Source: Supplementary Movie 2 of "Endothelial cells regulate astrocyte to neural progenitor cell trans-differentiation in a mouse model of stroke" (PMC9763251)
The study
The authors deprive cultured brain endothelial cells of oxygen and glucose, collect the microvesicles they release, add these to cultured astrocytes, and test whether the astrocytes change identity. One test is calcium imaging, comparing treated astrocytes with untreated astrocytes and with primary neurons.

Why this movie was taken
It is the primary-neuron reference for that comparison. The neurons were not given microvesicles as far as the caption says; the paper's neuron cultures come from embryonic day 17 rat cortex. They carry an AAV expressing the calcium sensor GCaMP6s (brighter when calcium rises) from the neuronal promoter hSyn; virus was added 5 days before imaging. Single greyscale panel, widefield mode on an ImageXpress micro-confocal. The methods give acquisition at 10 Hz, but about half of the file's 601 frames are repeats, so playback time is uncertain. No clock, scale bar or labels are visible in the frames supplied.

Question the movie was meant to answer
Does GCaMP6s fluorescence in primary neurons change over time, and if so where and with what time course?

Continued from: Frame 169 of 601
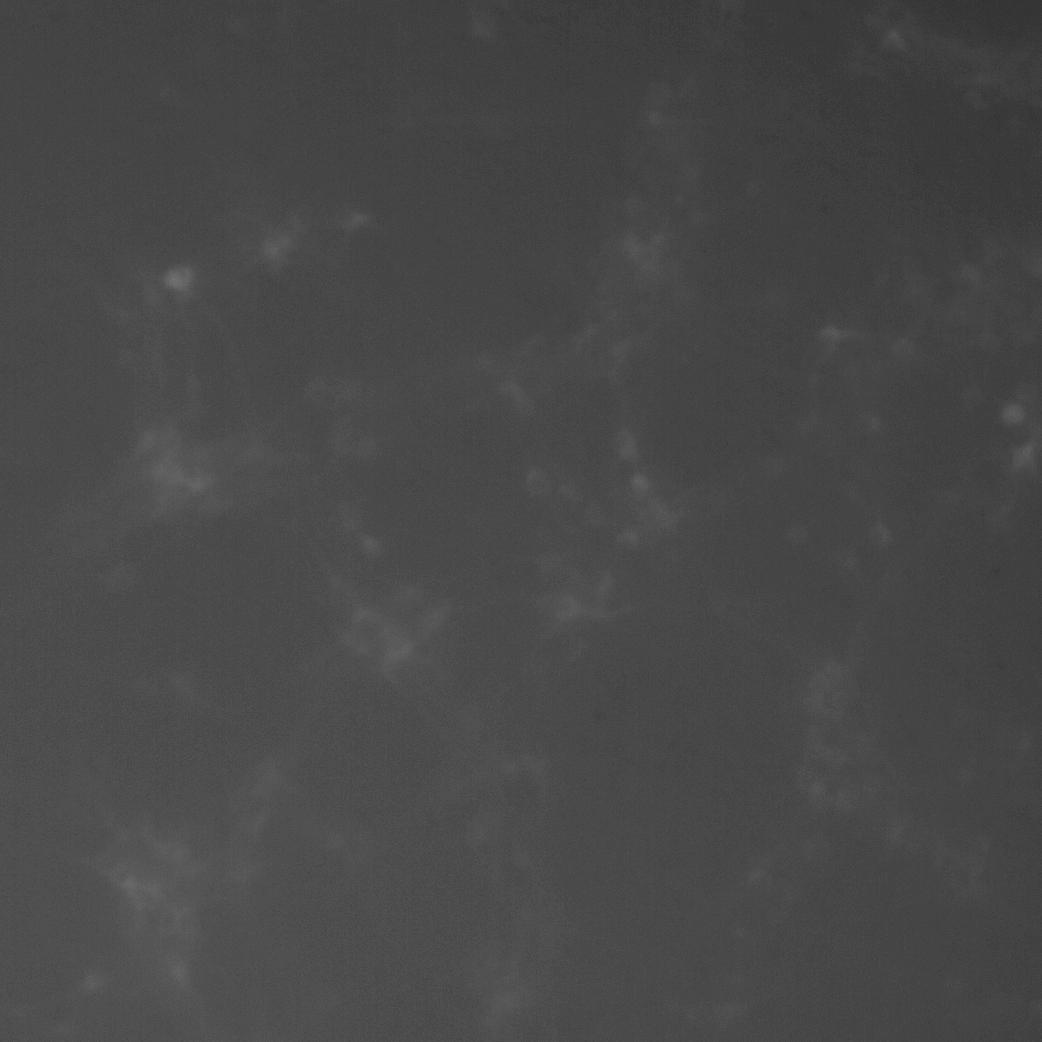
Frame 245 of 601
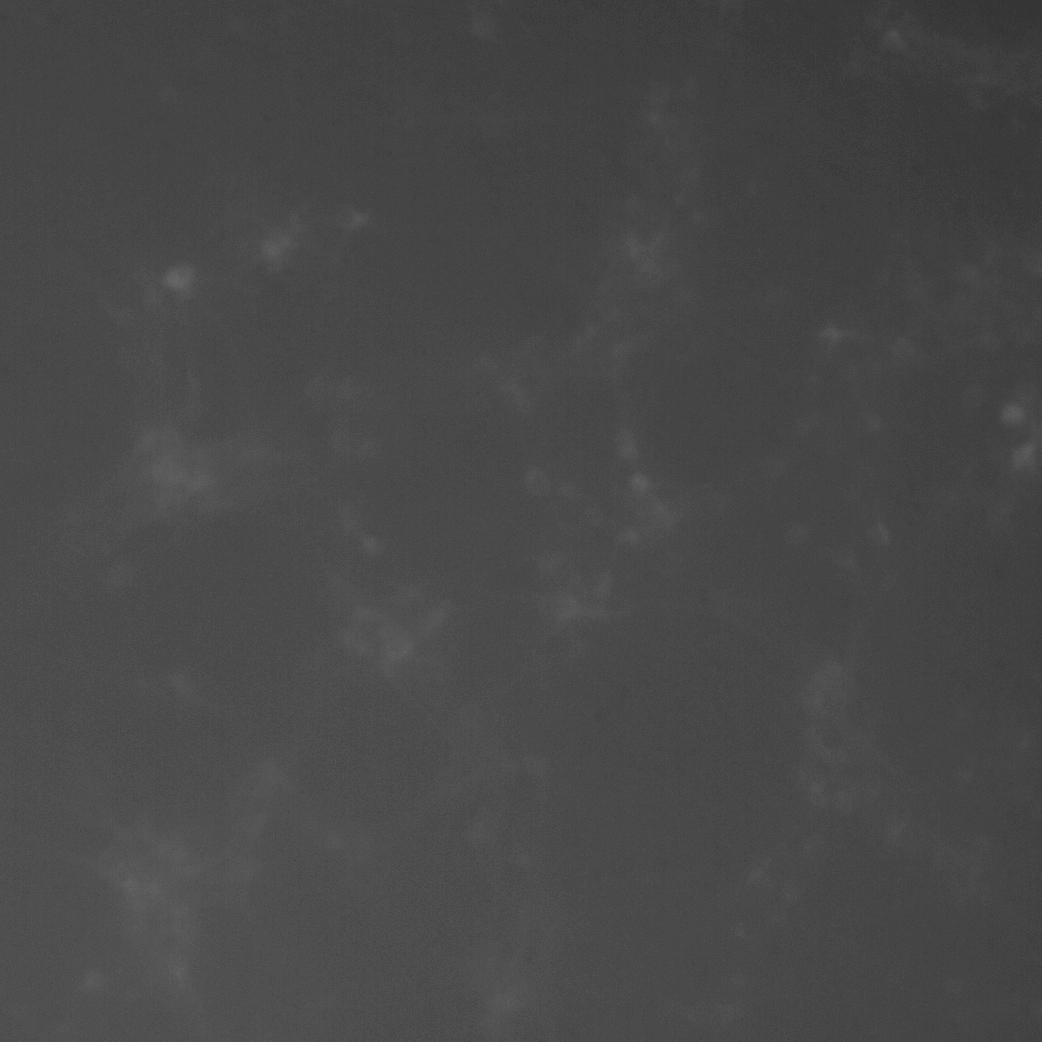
The neurons have settled into another quiet period, with the last of the burst signal draining away. The left and lower-left clusters lose a little more contrast, mostly in the first half of the interval, and their strands sink into the haze. The compact body above the left cluster, the slowest to recover, returns to its pre-burst level by about the middle of the interval. After that the network barely changes. This flattening suggests that calcium entry and removal are again nearly balanced at resting levels, and what remains is probably mostly resting GCaMP6s fluorescence.

The right-edge bodies soften only a little. A small amount of bleaching may therefore contribute to this late fade, though it cannot explain the much larger earlier fall.

No cluster refires. If the 10 Hz rate holds, about 6 s has passed since the peak. In other cortical cultures, synaptic vesicle pools and excitability recover over seconds, so the network may be regaining its ability to burst, but this signal cannot show that readiness.

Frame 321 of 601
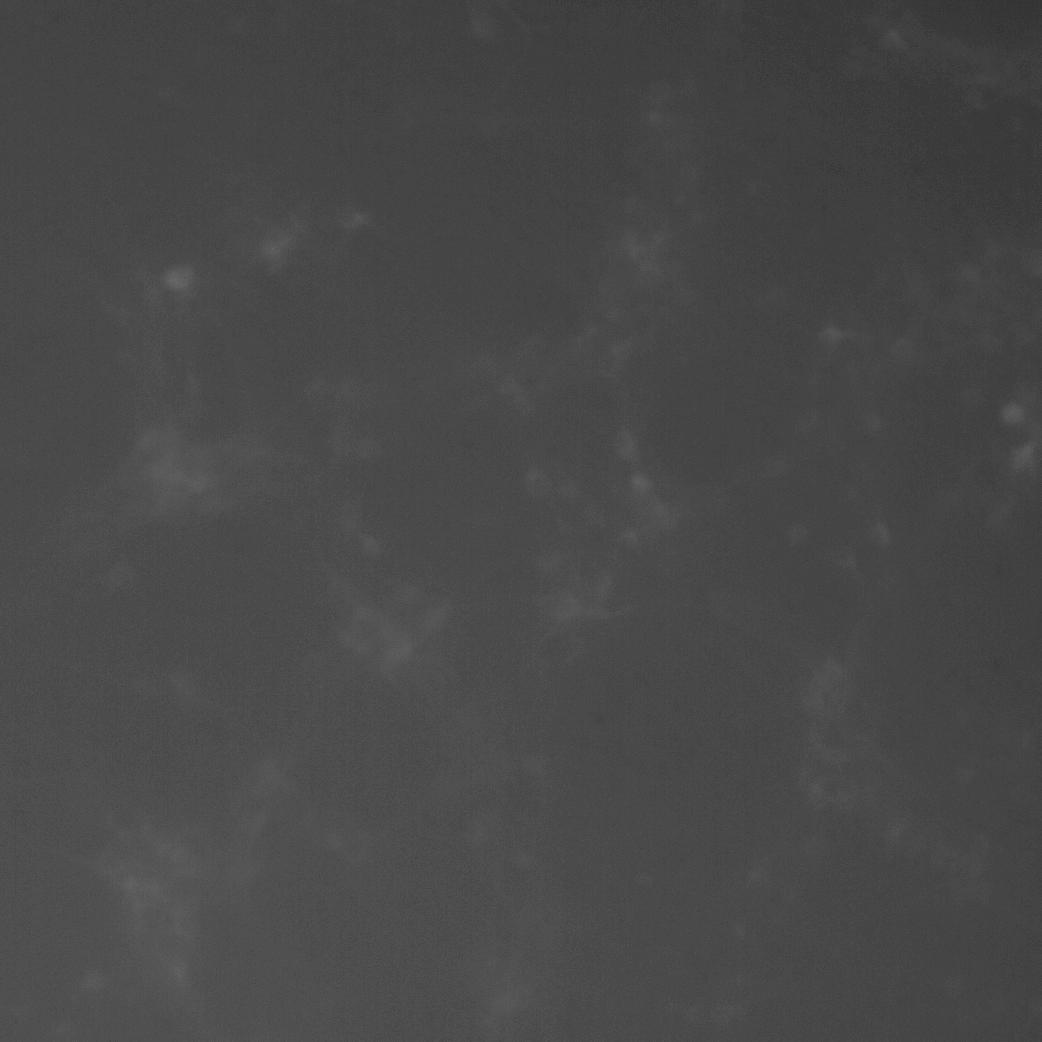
The neurons stay at rest, and no soma, cluster or neurite shows a rise that stands out from the flicker. If the 10 Hz rate holds, this stretch lasts about 3.8 s. The previous burst stayed visible for more than a second, so another of that size would probably have been noticed, though single spikes could still pass unseen. The left cluster and the cluster below and beside it soften very slightly, too little to separate a last trace of calcium removal from bleaching or compression.

With the clusters flat, what remains is probably resting GCaMP6s fluorescence, with calcium leak and extrusion in balance. About 10 s has now passed since the peak on the same timing, so the network does not burst again within that time. In other cortical cultures, gaps between bursts range from seconds to tens of seconds, partly set by vesicle refilling and slow potassium currents. With one burst seen, neither its rhythm nor the cause of this silence can be read here.

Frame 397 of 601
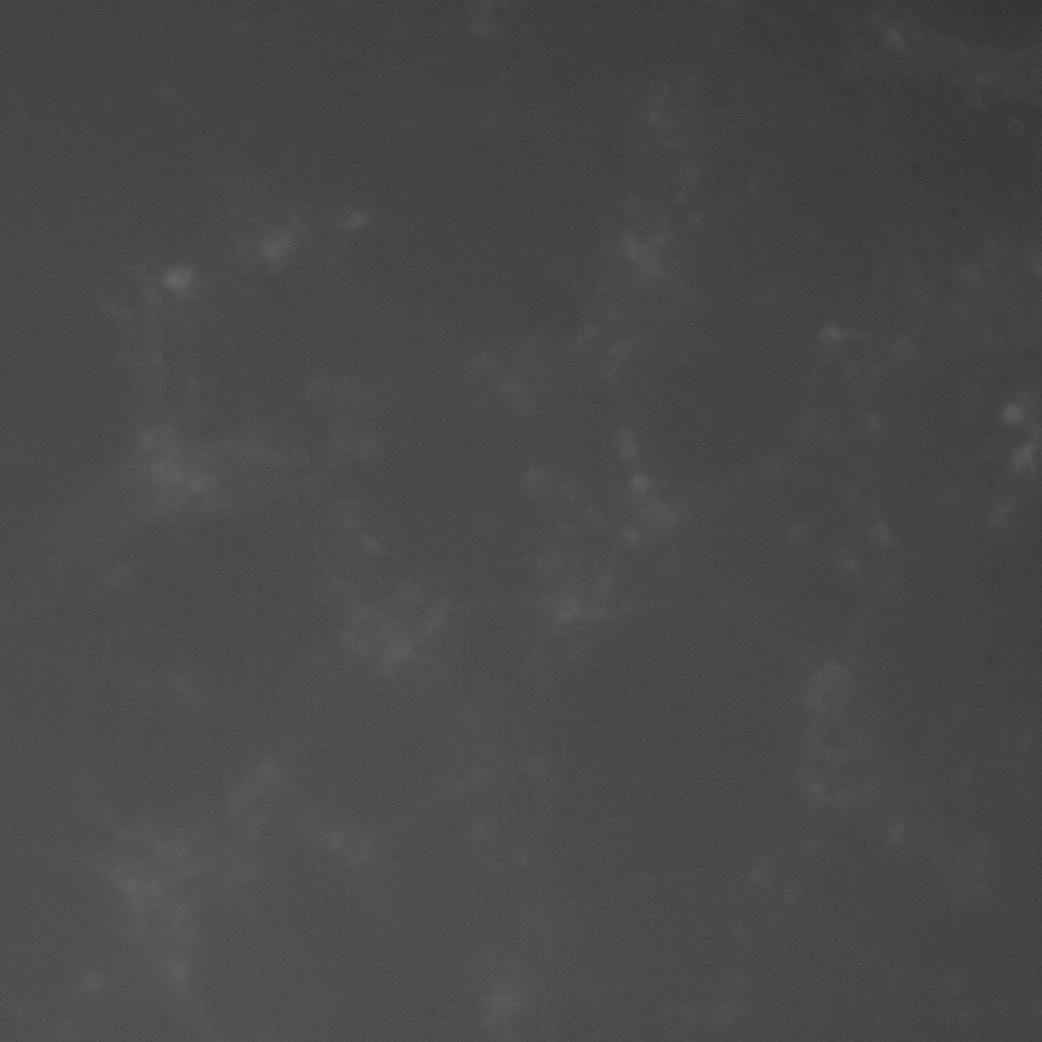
The neurons stay at rest for most of this interval, but near its end a few of them fire together, ending the pause with a small, local event. Beside the lower-left cluster a curved soma with a long process and a patch of cells next to it brighten, joined by the fibre from the small central cluster, a body near the right edge and one at the upper edge. The rise takes about 0.2 s if the 10 Hz rate holds, peaks roughly 0.4 s before the last frame, and has already lost half or more of its height in the curved soma by then, so these are completed calcium transients and not the foot of a larger burst. The dense clusters do not respond.

Cells lying far apart brightened within the same frame or two, which fits synaptic recruitment of a sparse group better than unrelated spikes, though nothing here tests it. The compact bright bodies and the gaps stay flat, which argues against a lamp change. The event comes about 13.5 s after the first peak. Probably too few cells were drawn in, or too little excitation reached the clusters, for activity to spread into a network burst.

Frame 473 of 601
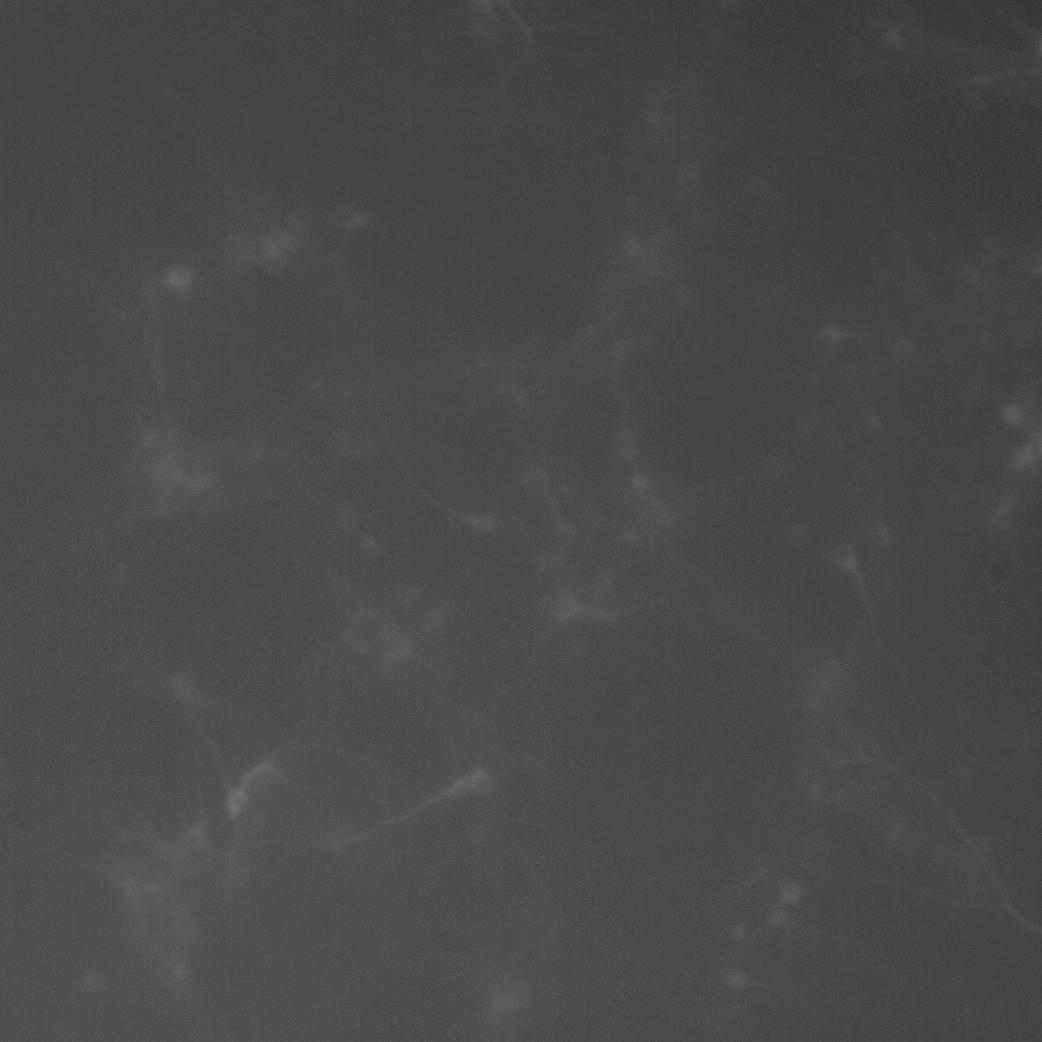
The neurons are active again: calcium has risen in scattered cells across the network. The curved soma beside the lower-left cluster, which led the small event earlier, lights up more strongly, together with a second soma above that cluster and their long neurites. Cells at the upper edge, beside the compact bodies, in the central gap, near the right edge and at the lower right follow. All were dim until about 0.3 s before this frame if the 10 Hz rate holds, nearly 18 s after the first peak. The two somata near the lower-left cluster rise first and have levelled off, while cells on the right are still climbing, so recruitment spread over about 0.2 s, slower than in the first burst.

Such spread-out but linked onset fits synaptic recruitment better than isolated spikes. The dense clusters do not brighten at all, and the isolated upper soma that joined the first burst stays dark. Conversely, the lower-right bodies and the soma in the central gap, with its long neurite, showed no clear response in the first burst. This is therefore a different, sparser set of cells and not a weak copy of that burst; the same curved soma and fibre took part in the small event about 4 s before. The left compact body and the round body at the right edge stay steady, arguing against a lamp change.

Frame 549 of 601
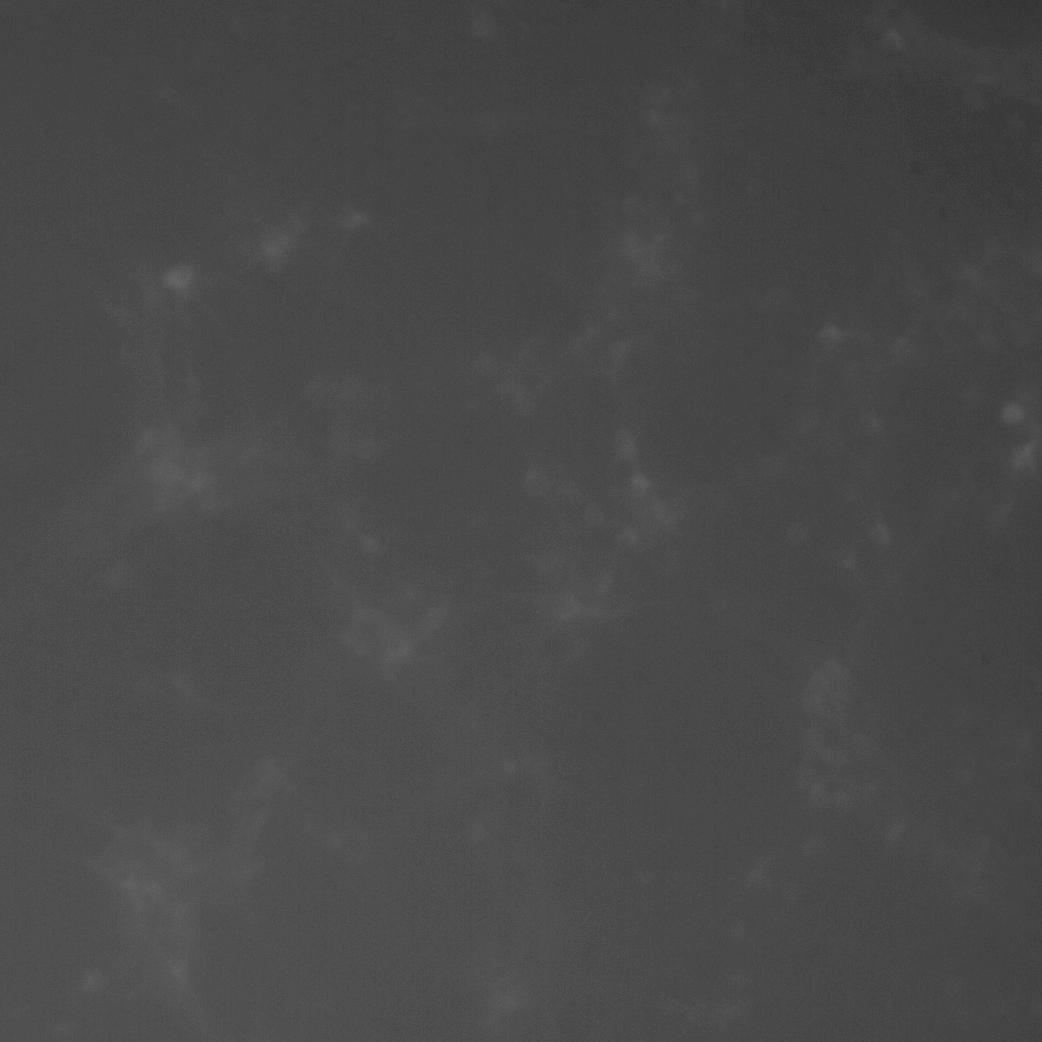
The neurons finish this sparse event and return to rest. The active frame caught it close to its peak: the last cells on the right crest about 0.1 s later, then every participant fades. The two somata above and beside the lower-left cluster lose half of their signal in about 0.3-0.4 s if the 10 Hz rate holds, their long neurites disappear, and the upper-edge neurites, the right-hand fibres and the small lower-right bodies fade with them. Little remains by about 1.25 s, apart from a weak trace in the late cell on the right.

The dense clusters never light up as they did in the first burst, so this was an event recruiting fewer cells. Incomplete synaptic recovery or a weaker trigger could explain that, but neither is tested. The decay in single cells is about as fast as after the first burst, so these cells probably cleared calcium normally, and what differed was how many took part. The compact bright bodies hold nearly steady, so bleaching does not explain the fall.

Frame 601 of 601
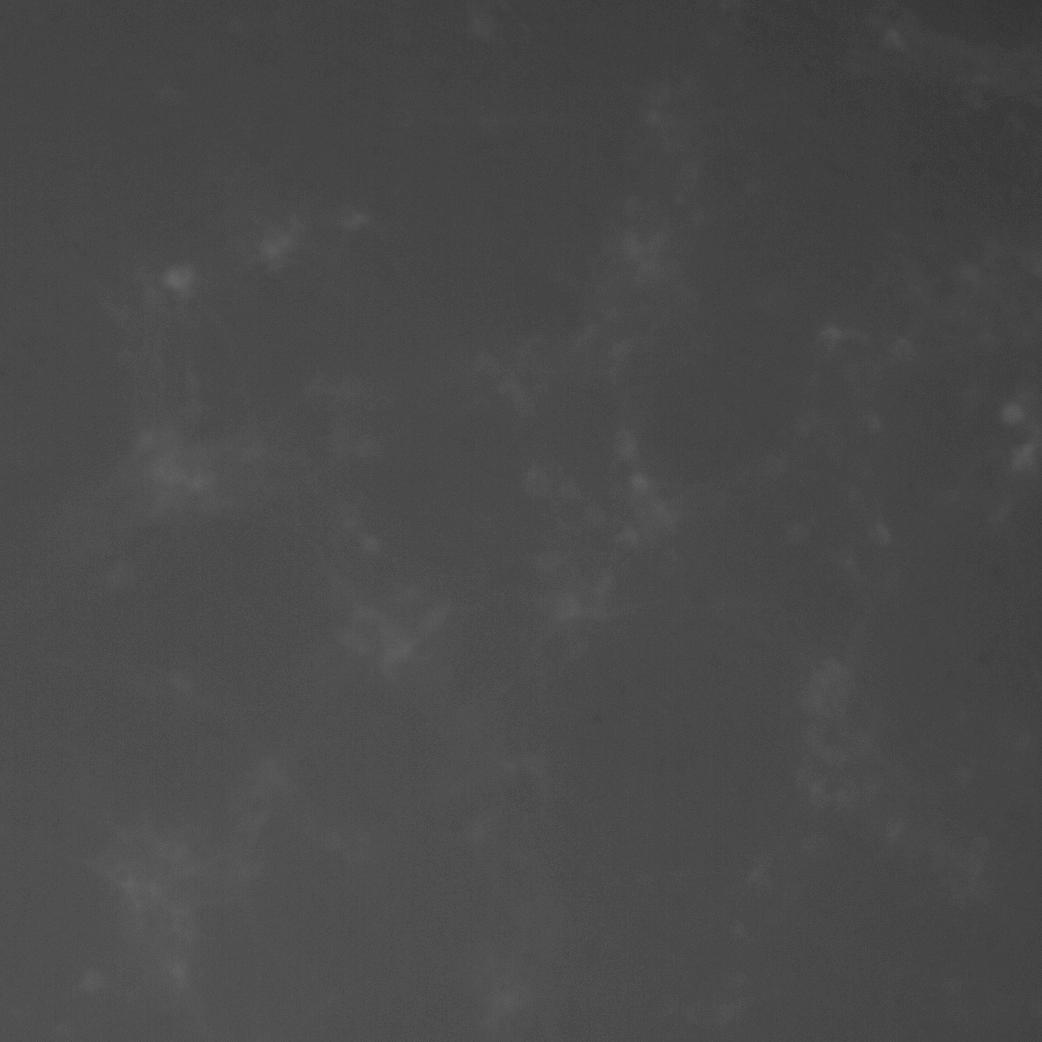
The neurons end the recording at rest: no soma, cluster or neurite rises above the flicker, and the cells that joined the last event stay dim. If the 10 Hz rate holds, this stretch lasts about 2.6 s, long enough to have caught another burst like the first, though single spikes could be missed. The lower-left cluster changes too little to read as calcium.

Calcium in these untreated neurons therefore does change over time. A strong rise, shared by most clusters and their neurites, peaked within about 0.2-0.3 s, halved in 0.3-0.65 s depending on the compartment, and took a second or more to clear. Two sparse events followed, a very small one about 13.5 s later and a wider one nearly 18 s later, which shared several cells and spared the dense clusters. Recurrent synaptic firing is the likeliest cause, but without blockers or voltage recording it remains an inference. Three unequal events cannot establish a rhythm. Of the bodies that were bright at rest, those above the left cluster joined the burst, while the round one at the right edge never did, so only its health remains unresolved.

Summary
These cortical neurons are wired into a network of clustered somata joined by neurites. Firing probably opens voltage-gated channels and NMDA receptors, so GCaMP6s reports the calcium that enters and then its removal by pumps, exchangers and stores. Times below assume 10 Hz with half the file frames repeated (about 0.05 s each).

The neurons stay quiet for about 5.7 s. In frame 115 a few cells near the upper and lower edges begin to brighten, and by frame 117 nearly every cluster and its neurites have joined, the upper right slightly ahead of the lower left. Calcium-bound sensor peaks at frames 119-121 (about 6 s), showing somata as rings around dark nuclei. It then falls by half in about 0.3 s in thin neurites, 0.4 s in dense clusters and up to 0.65 s in some somata, and is near rest by frame 169 (8.4 s). A few scattered cells fire a small event near frame 389 (19.4 s). A wider but still sparse event, with several of the same cells, peaks near frame 473 (23.6 s) and fades within about 1.25 s, and the neurons end at rest (30 s). Recurrent excitation probably synchronises these events, but nothing here tests it.

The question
Yes for whether and where, with an uncertain clock. GCaMP6s fluorescence clearly changes: frames 113 and 119 contrast quiet and bursting neurons, frame 129 shows decay, and frames 245 and 601 show rest. The main rise spans nearly all clusters and their neurites, takes two or three camera exposures, and clears over a second or more. Two sparser rises, at frames 387-397 and 469-489, leave the dense clusters flat.

Absolute timing depends on the stated rate, and three unequal events give no rhythm. Amplitudes are also insecure: the file keeps average frame brightness almost constant, so cell-free gaps and the non-responding right-edge body darken by up to a tenth at the peak, and the burst is understated. The movie does not show why the neurons fire.

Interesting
First, the later events drew on a different set of cells from the burst. The dense clusters and the isolated upper soma joined only the burst, while the lower-right bodies and a soma in the central gap responded clearly only at frame 473. The curved soma beside the lower-left cluster fired in both sparse events, 4 s apart. I am sure of the difference and unsure of the cause: these could be a separate cell type, or early-firing cells whose activity failed to spread. Longer recordings with cell-type markers, then glutamate receptor blockers, would test it.

Second, thin neurites cleared faster than somata, as a fraction of their own rise, so this is not only faint processes fading from view. Surface-to-volume ratio is the likely reason, but sensor saturation in somata could contribute. A lower-affinity sensor would separate them.

Third, the bodies that were bright at rest are not one class. The compact body above the left cluster burst with the network and cleared slowly, so it is a living, connected neuron. The round body at the right edge never brightened; it could be a dying cell, a neuron with saturated sensor, or autofluorescent debris. A viability dye, a neuronal marker and brief potassium depolarisation would separate these.

